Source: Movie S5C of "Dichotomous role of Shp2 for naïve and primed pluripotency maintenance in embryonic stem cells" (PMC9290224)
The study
The authors reduce or inhibit Shp2 in mouse embryonic stem cells and test what this does in culture conditions used for two pluripotent states, naïve (like the pre-implantation embryo) and primed (like the post-implantation epiblast).

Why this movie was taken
It is one of a set comparing culture media on the same reporter cells. The cells carry two Oct4 reporters: GFP (green), driven by the distal enhancer, which is active in the naïve state, and RFP (red), driven by the proximal enhancer, which is active in the primed state. Cells with both colours are called intermediate. Here the medium, labelled Serum+LIF+CHIR+iShp2, contains LIF, the Gsk3β inhibitor CHIR99021 and the Shp2 inhibitor RMC-4550 in place of the usual Mek1 inhibitor. Single panel, green and red merged, live fluorescence imaging, one image per hour; the printed clock runs from 0 to about 47 h. Scale bar 500 µm.

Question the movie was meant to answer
In this medium, how do the green and red signals of the cells change over time, if at all?

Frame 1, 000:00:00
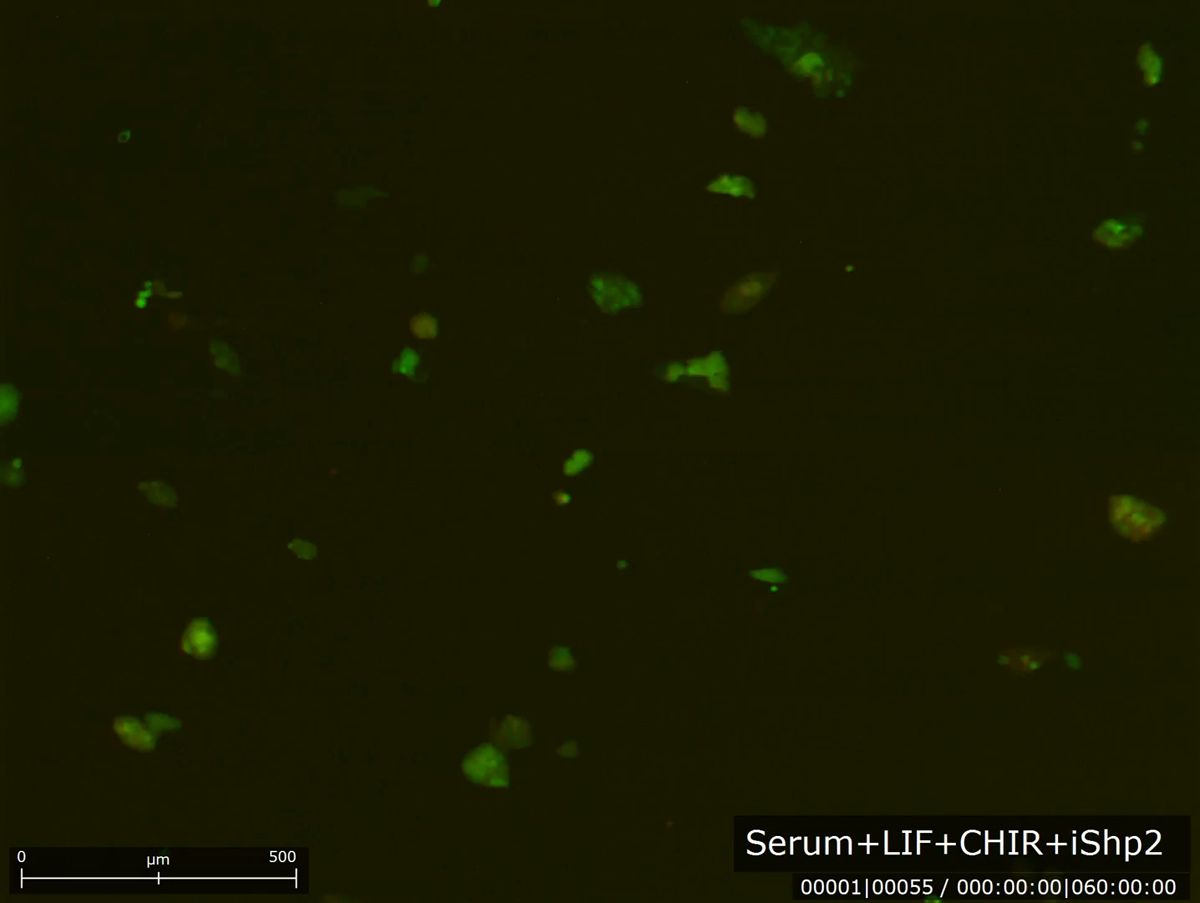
Mouse embryonic stem cells are growing here as small, scattered colonies, and their two reporters show which Oct4 enhancer each cell is using. GFP reports the distal, naïve-state enhancer and RFP the proximal, primed-state one. In other work, LIF sustains naïve genes through Stat3, while CHIR99021 blocks Gsk3β, stabilising β-catenin and relieving Tcf3 repression of those genes. Against this, the cells' own Fgf4 drives Ras–Erk signalling, which prepares them to leave the naïve state. Shp2 relays receptor signals to Ras, so RMC-4550 should dampen Erk upstream of Mek1. The test is whether that can stand in for direct Mek1 inhibition, even with serum supplying growth factors.

At the start the population is mixed. Most colonies express GFP, but many carry RFP as well, making them intermediate, and a few lean toward RFP. Levels also differ among neighbouring colonies and within single ones, as expected if cells in serum drift between states. Most colonies are under about 100 µm across, probably a few to a couple of dozen cells. Some are compact and bright, others flatter and dim, perhaps because they are thinner or express less reporter. Small bright specks are probably dying cells or fragments. Both proteins are stable, so present fluorescence partly reflects earlier enhancer activity.

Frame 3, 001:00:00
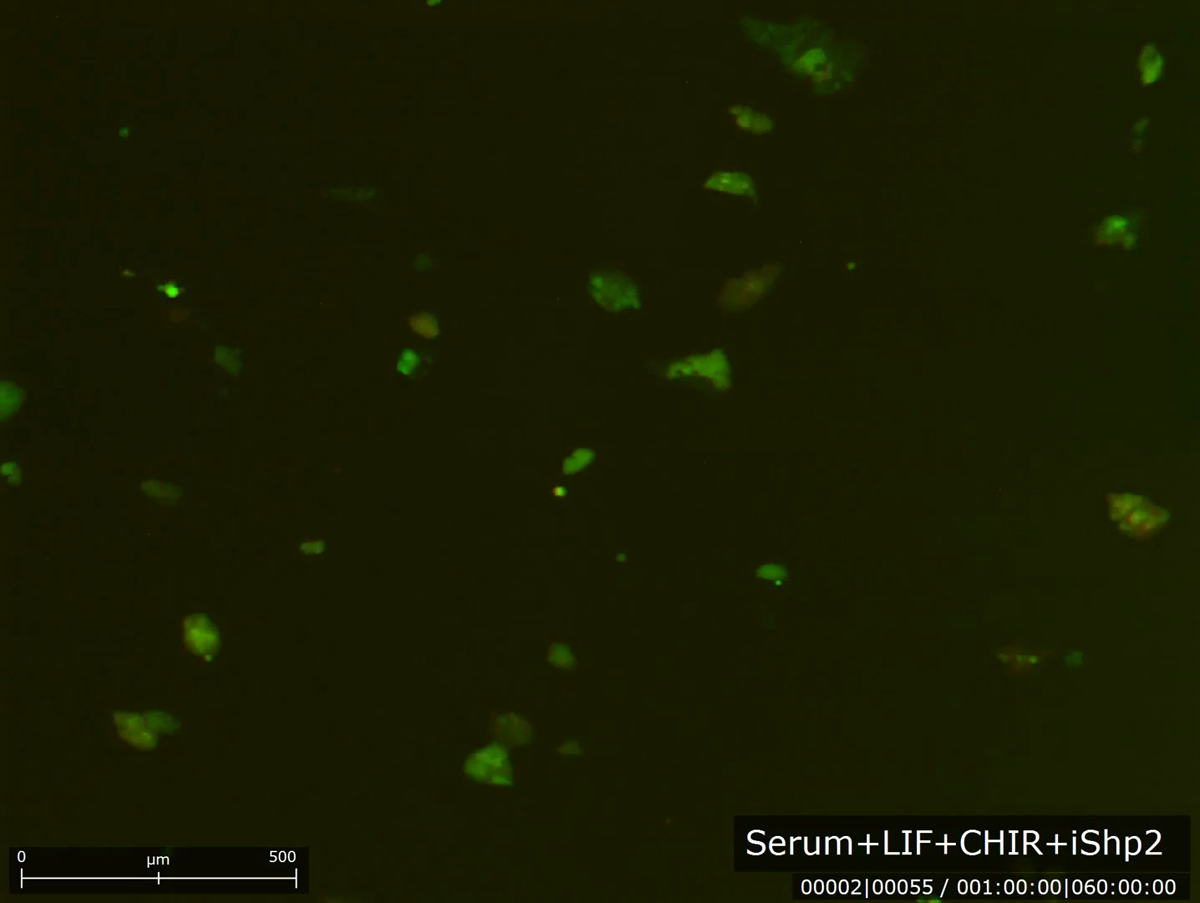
The cells are rearranging within and between their colonies, while their reporter balance has not clearly moved. Colonies that expressed mostly GFP still do, and the intermediate ones keep their RFP. One hour is short for a state change to show: even if RMC-4550 has already lowered Erk activity, enhancer use must shift, new reporter must mature and old protein must be diluted or degraded.

Cell movement is faster. The branched GFP-positive colony near the centre has become more continuous, and two neighbouring colonies at the lower left now touch more broadly, probably through actin-driven crawling and E-cadherin adhesion. A loose cluster of bright GFP-positive cells at the upper left has gathered into one compact bright body about 50 µm away. That could be aggregation, or rounding and loosening of stressed or dying cells; hourly images cannot decide. Its brightness probably reflects compaction more than new distal-enhancer activity.

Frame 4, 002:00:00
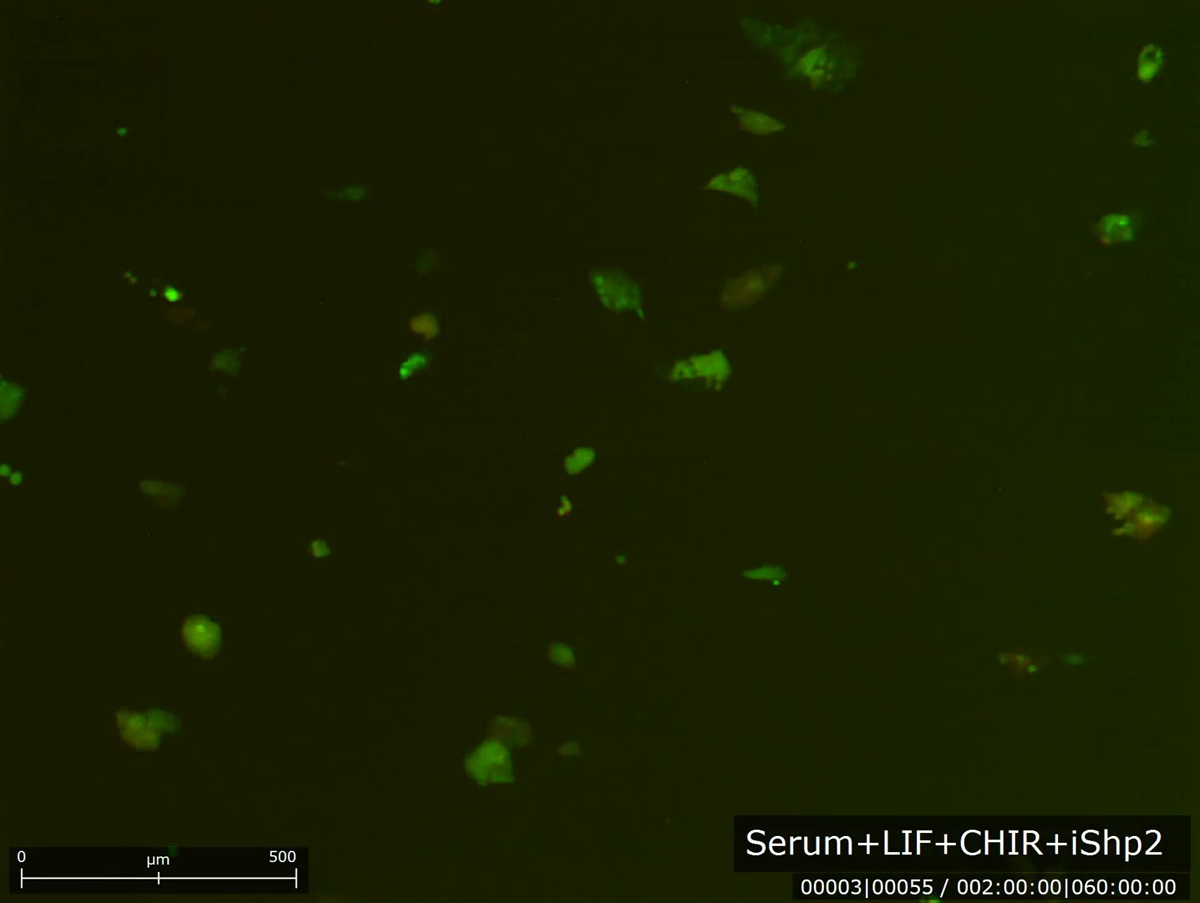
The cells are actively remodelling their colony edges, still without a clear change in enhancer use. The large intermediate colony near the right edge has opened a cleft and pushed out short, finger-like extensions, and the branched GFP-positive colony near the centre has grown similar ones along its lower margin. A GFP-positive colony just above it now trails a thin process, while the rounded colony at the lower left has become smoother and more compact. Such mixed behaviour within an hour probably reflects shifting balance between actin protrusion, cortical tension and cell–cell adhesion; it need not be a response to RMC-4550.

The bright body at the upper left stays compact, with small GFP-positive pieces beside it, which slightly favours stress or death over aggregation. RFP persists in the intermediate colonies, and the mostly GFP ones remain so. The slight overall rise in green haze also lies between colonies, so it is not distal-enhancer activation.

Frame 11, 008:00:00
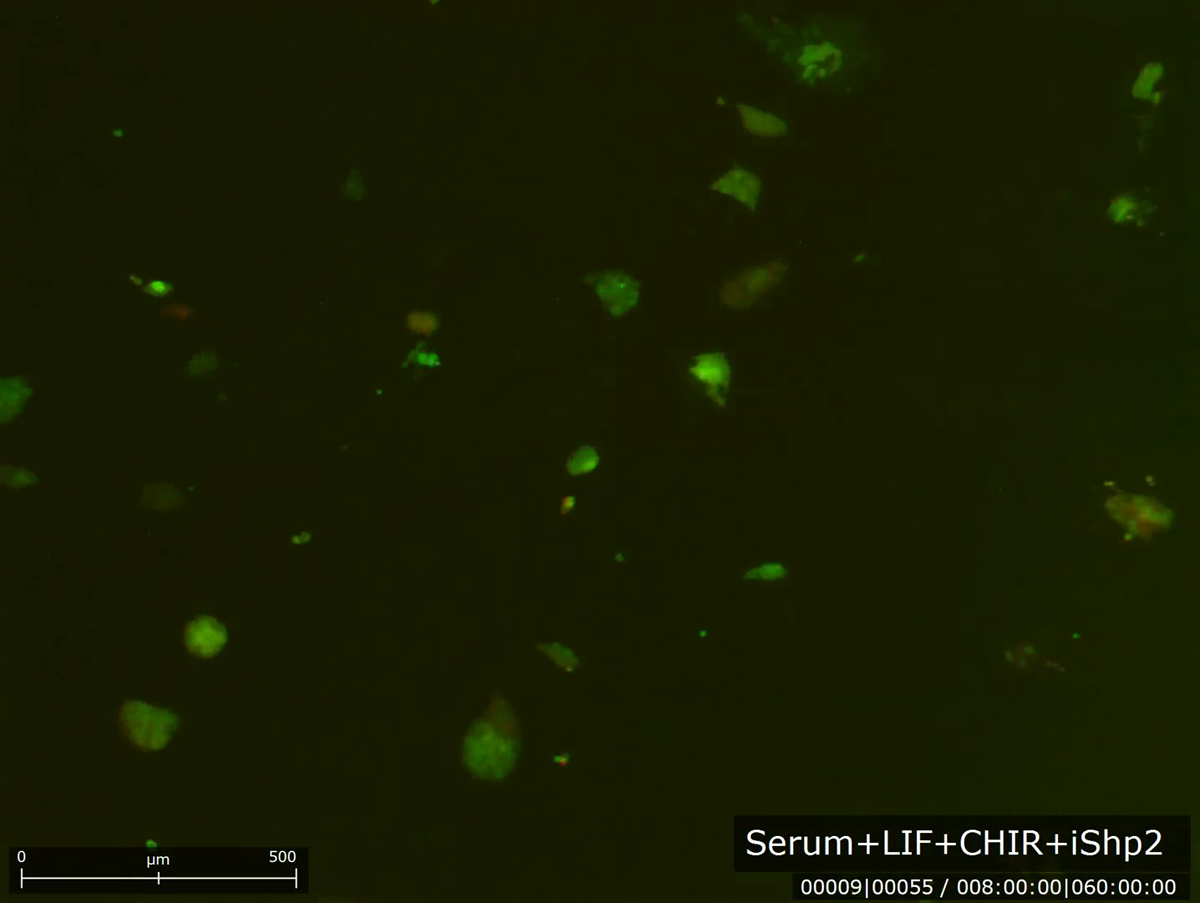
The colonies are pulling together into smoother, more cohesive units, and their reporters have not moved toward the naïve state; if anything RFP has gained. Summed over the larger colonies, RFP is up by more than a third since the start and GFP by about a quarter, largely because the colonies have spread; stored or still-maturing RFP could contribute. The large intermediate colony closed its cleft by 3 h, so that opening was transient, but it sheds small bodies with both reporters from about 7 h. The branched GFP-positive colony drew into a compact body with a short trailing process by about 6 h, and the touching lobes at the lower left merged into one rounded colony. E-cadherin adhesion and actomyosin tension probably drive this, and CHIR-stabilised β-catenin may help.

At the bottom, a dim RFP-leaning colony has joined its GFP-positive neighbour as a tapered cap. The two parts still differ, so contact has not equalised their enhancer use.

Some cells are faring worse: a flat, dim colony beside this pair shrank to a small bright remnant by 3 h, probably dying or detaching. The bright upper-left body, however, remains intact and now has tapered ends, which weakens my earlier death reading.

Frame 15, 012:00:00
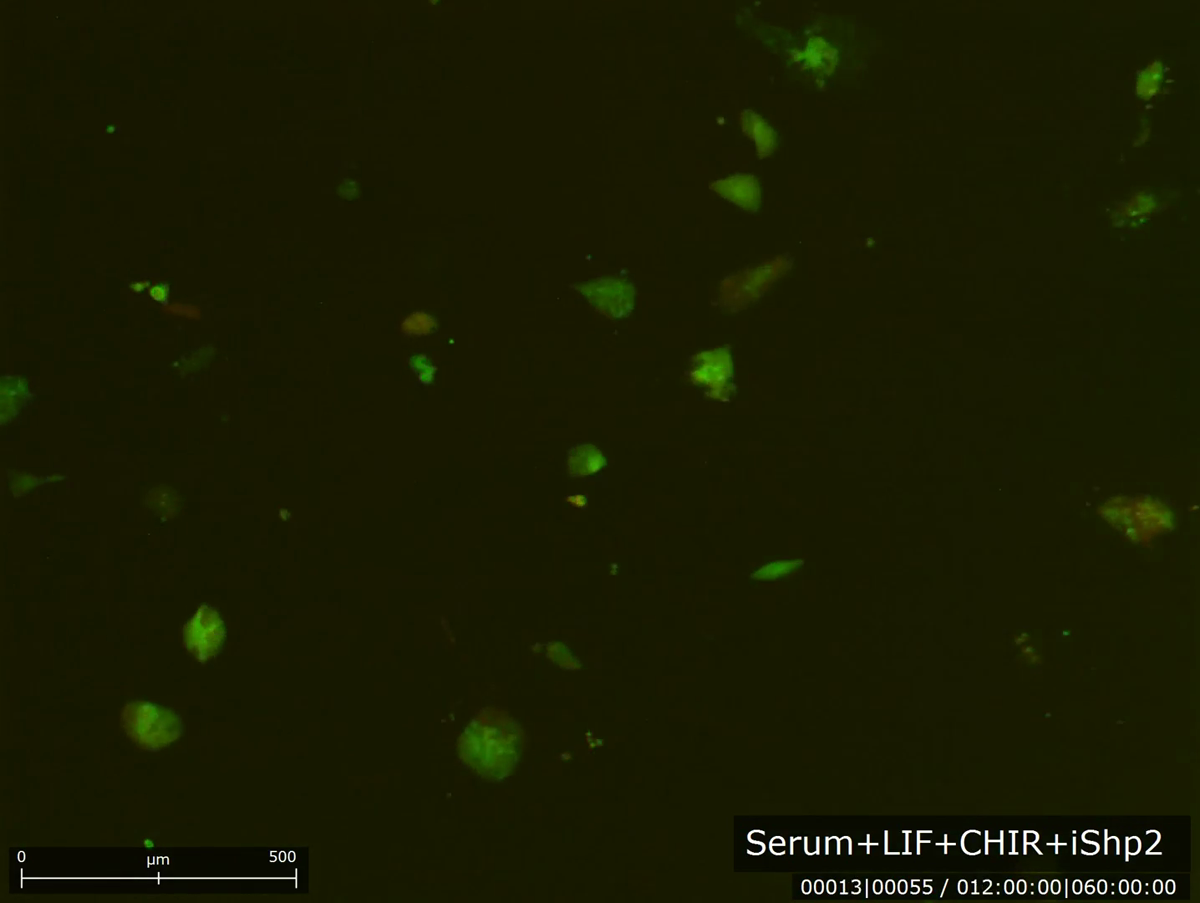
The colonies keep remodelling, and the reporter balance is beginning to turn: total RFP stops rising at about 10 h while GFP goes on climbing, bringing their ratio back to roughly where it started. At the bottom, the RFP-leaning cap has been drawn into its GFP-positive neighbour, so the pair is now one rounded colony with a dim RFP rim: the cells share a surface but their reporters still differ. A ragged GFP-positive cluster left of centre contracted into a compact body by about 10 h, then became indented. The smooth colony at the lower left became uneven and elongated, with patches low in GFP that still carry RFP, so its cells probably differ in distal-enhancer use.

Elsewhere cells stretch out: one at the left edge extends a long process and a GFP-positive group right of centre has become spindle-shaped, probably through adhesion to the substrate.

A dim RFP-containing group at the lower right has broken into specks, and the larger, mostly GFP-positive lower colony of the upper-right pair is fraying and shedding bright bodies, so probable death is not confined to RFP-rich cells. Such losses could still change the population's reporter mix without any cell switching state. The bright upper-left body has rounded up again with a dim centre, so its fate is open once more.

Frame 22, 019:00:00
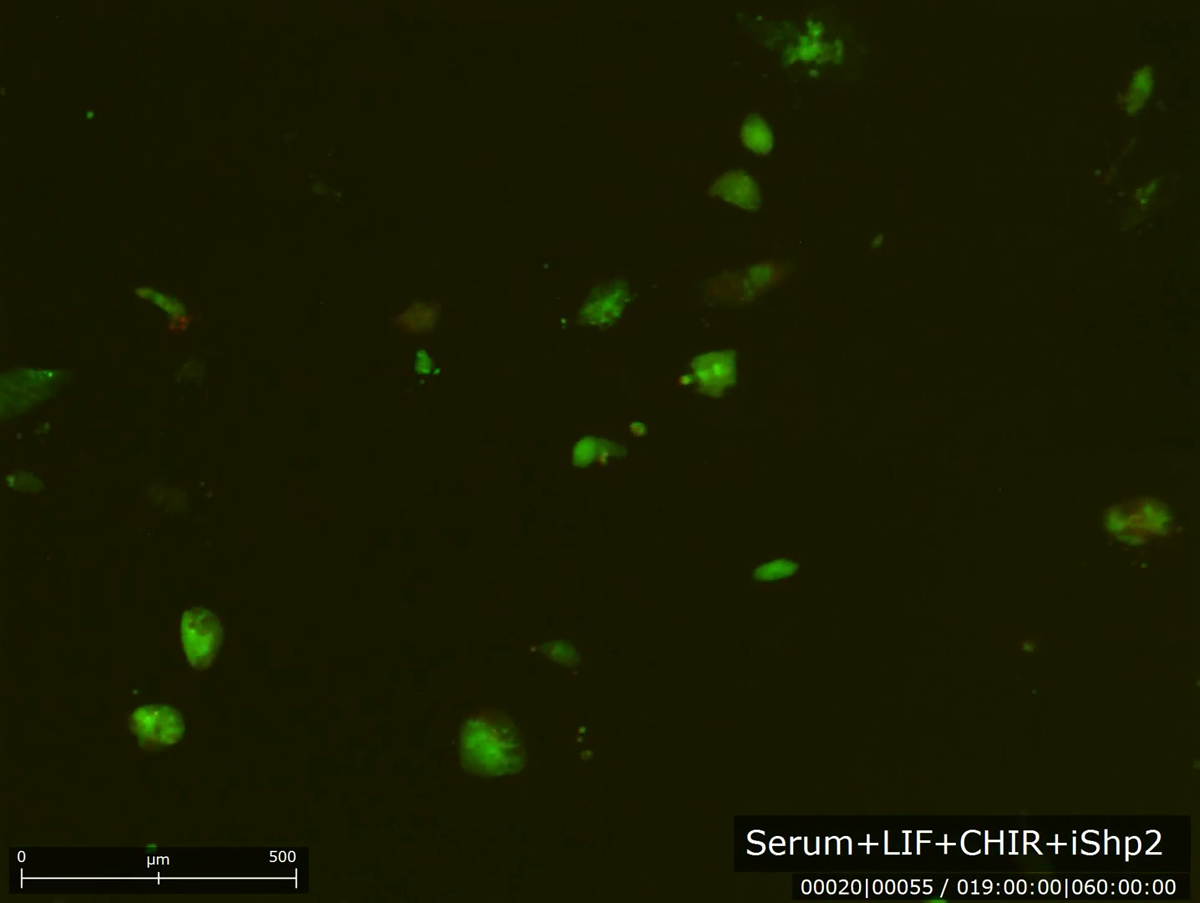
The surviving colonies are raising their distal-enhancer GFP, so the field now leans toward the naïve reporter. Total GFP in the larger survivors is about 70% above the start, while their RFP has slipped only a little from its 10 h peak and is still above its starting level. The ratio therefore falls mainly because GFP rises inside intact colonies, not because RFP-bearing cells disappear.

Cells are being lost all the same, and the losses take dim or loose groups of both kinds. The RFP-leaning colony left of centre flattened and faded and the lower-right RFP-containing remnants are nearly gone, but a dim GFP-leaning group near the first is also down to specks, and the mostly GFP-positive lower colony of the upper-right pair has thinned to a small ragged remainder. RFP persists in the large intermediate colony, in patches among GFP-positive cells, and as a dim rim on the bottom colony. In the RFP-leaning colony right of centre, a GFP-rich patch now stands out, through either local enhancer activity or cell rearrangement.

The central colony touched a small bright RFP-containing body by 13 h, stretched out by 17 h, then had a separate small body beside it from 18 h, possibly an expelled dying cell.

The upper-left bright body spread into a spindle by about 16 h, so my early death reading was probably wrong; the RFP-positive cell beside it has become ragged.

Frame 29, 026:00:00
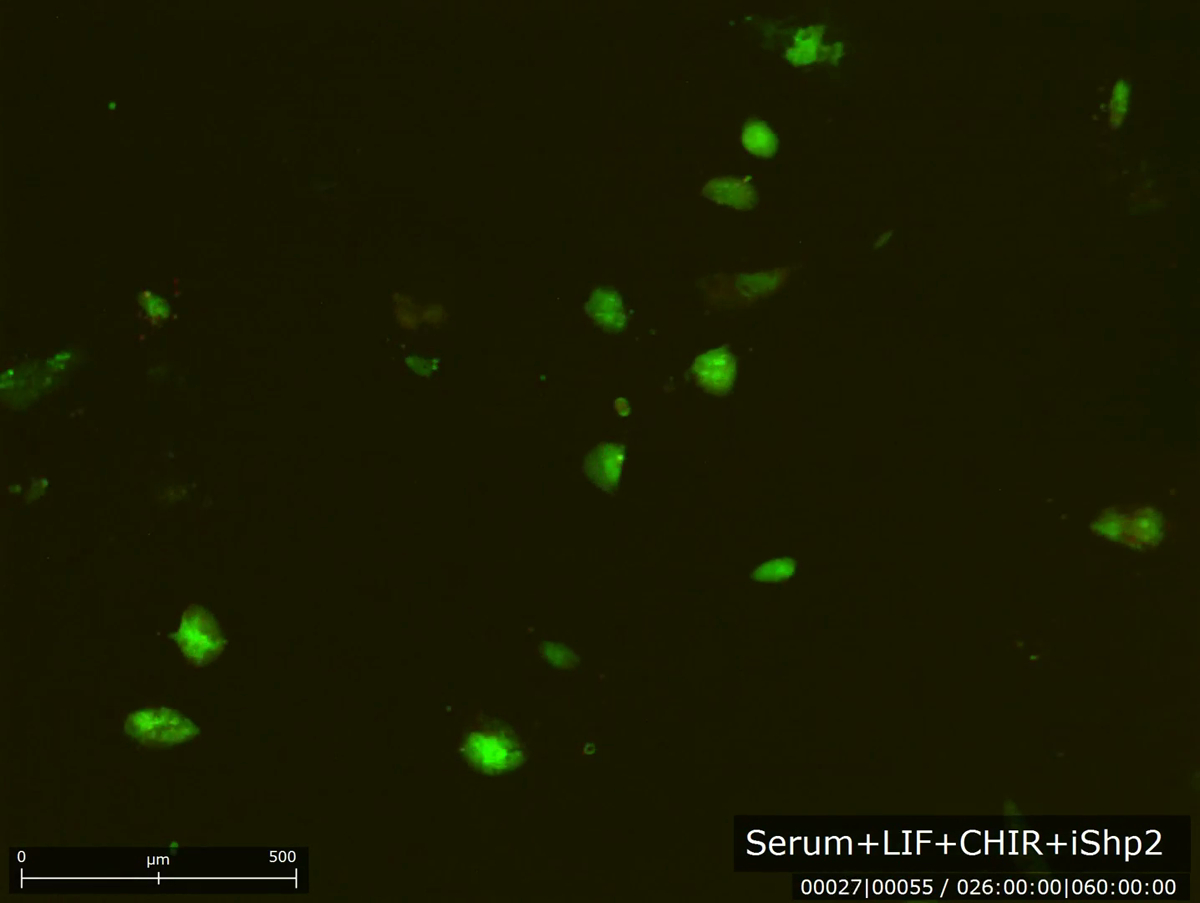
The surviving colonies are consolidating around strong distal-enhancer GFP, while proximal-enhancer RFP recedes. In the larger survivors total GFP has doubled since the start, and RFP is about a fifth below its 10 h peak, close to its starting level. The ragged GFP-positive colonies at the top and near the centre have condensed into compact bodies, and the central colony withdrew its process by about 24 h, probably through adhesion and cortical tension. The bottom colony now has a bright GFP core and only a faint RFP rim. Compaction stacks cells and raises brightness, but it should brighten RFP too, so opposite trends within the same colonies hint at a real shift toward naïve-enhancer use, or replacement of RFP-bearing cells inside them.

Whole groups are lost too: the RFP-positive cell at the upper left broke into specks, the RFP-leaning colony left of centre thinned and split into dim lobes, a dim group near the left edge fragmented, and the lower, mostly GFP-positive colony of the upper-right pair is reduced to a faint residue. The large intermediate colony keeps RFP between two GFP-rich lobes, so conversion is incomplete.

Expansion is uneven. The central colony covers more than twice its starting area and the lower-left one about one and a half times, consistent with proliferation or spreading, whereas the top and branched colonies have contracted or stayed level. With the losses, total labelled area is only about a tenth larger than at the start.

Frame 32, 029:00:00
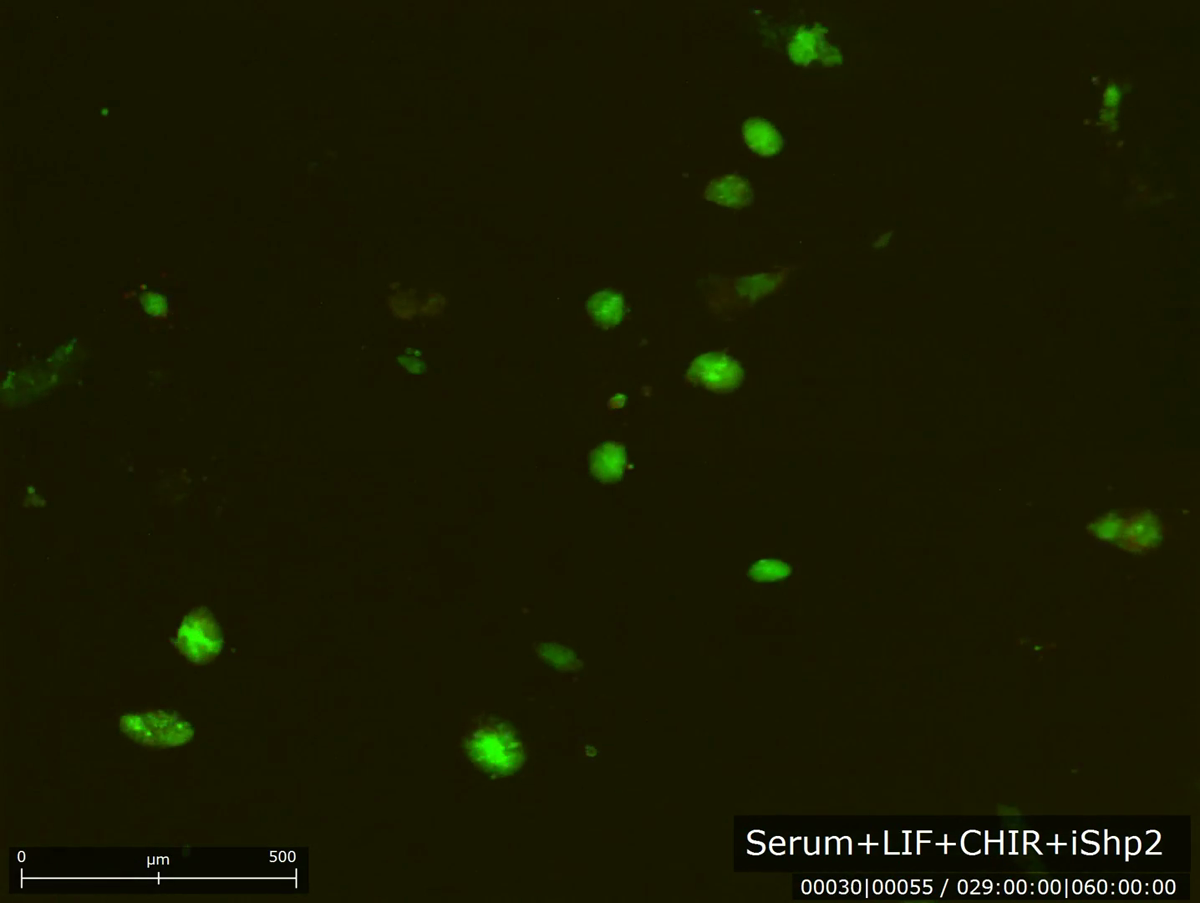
The healthier colonies are rounding up around distal-enhancer GFP and shedding material, while failing groups keep dropping out. The central colony lost its pointed corners by 28 h. A bright spot that had sat at or near its margin is gone from the colony at 29 h, and a small speck now lies just outside. This is probably extrusion of a condensed, dying cell, though hourly images cannot prove they are the same object. The GFP-positive colony above it broadened into a smooth oval, more likely by reshaping than by growth in three hours.

The small intermediate colony at the upper right, GFP-rich at one end and RFP-bearing at the other, became ragged and fragmented, probably dying. The RFP specks around the upper-left GFP body have mostly gone, leaving it compact. Such losses remove some RFP, but over the same three hours the larger surviving colonies together also lose a little RFP and gain a little GFP, so the naïve-ward drift does not depend on whole groups dying. RFP still persists in the large intermediate colony and the flat colony right of centre.

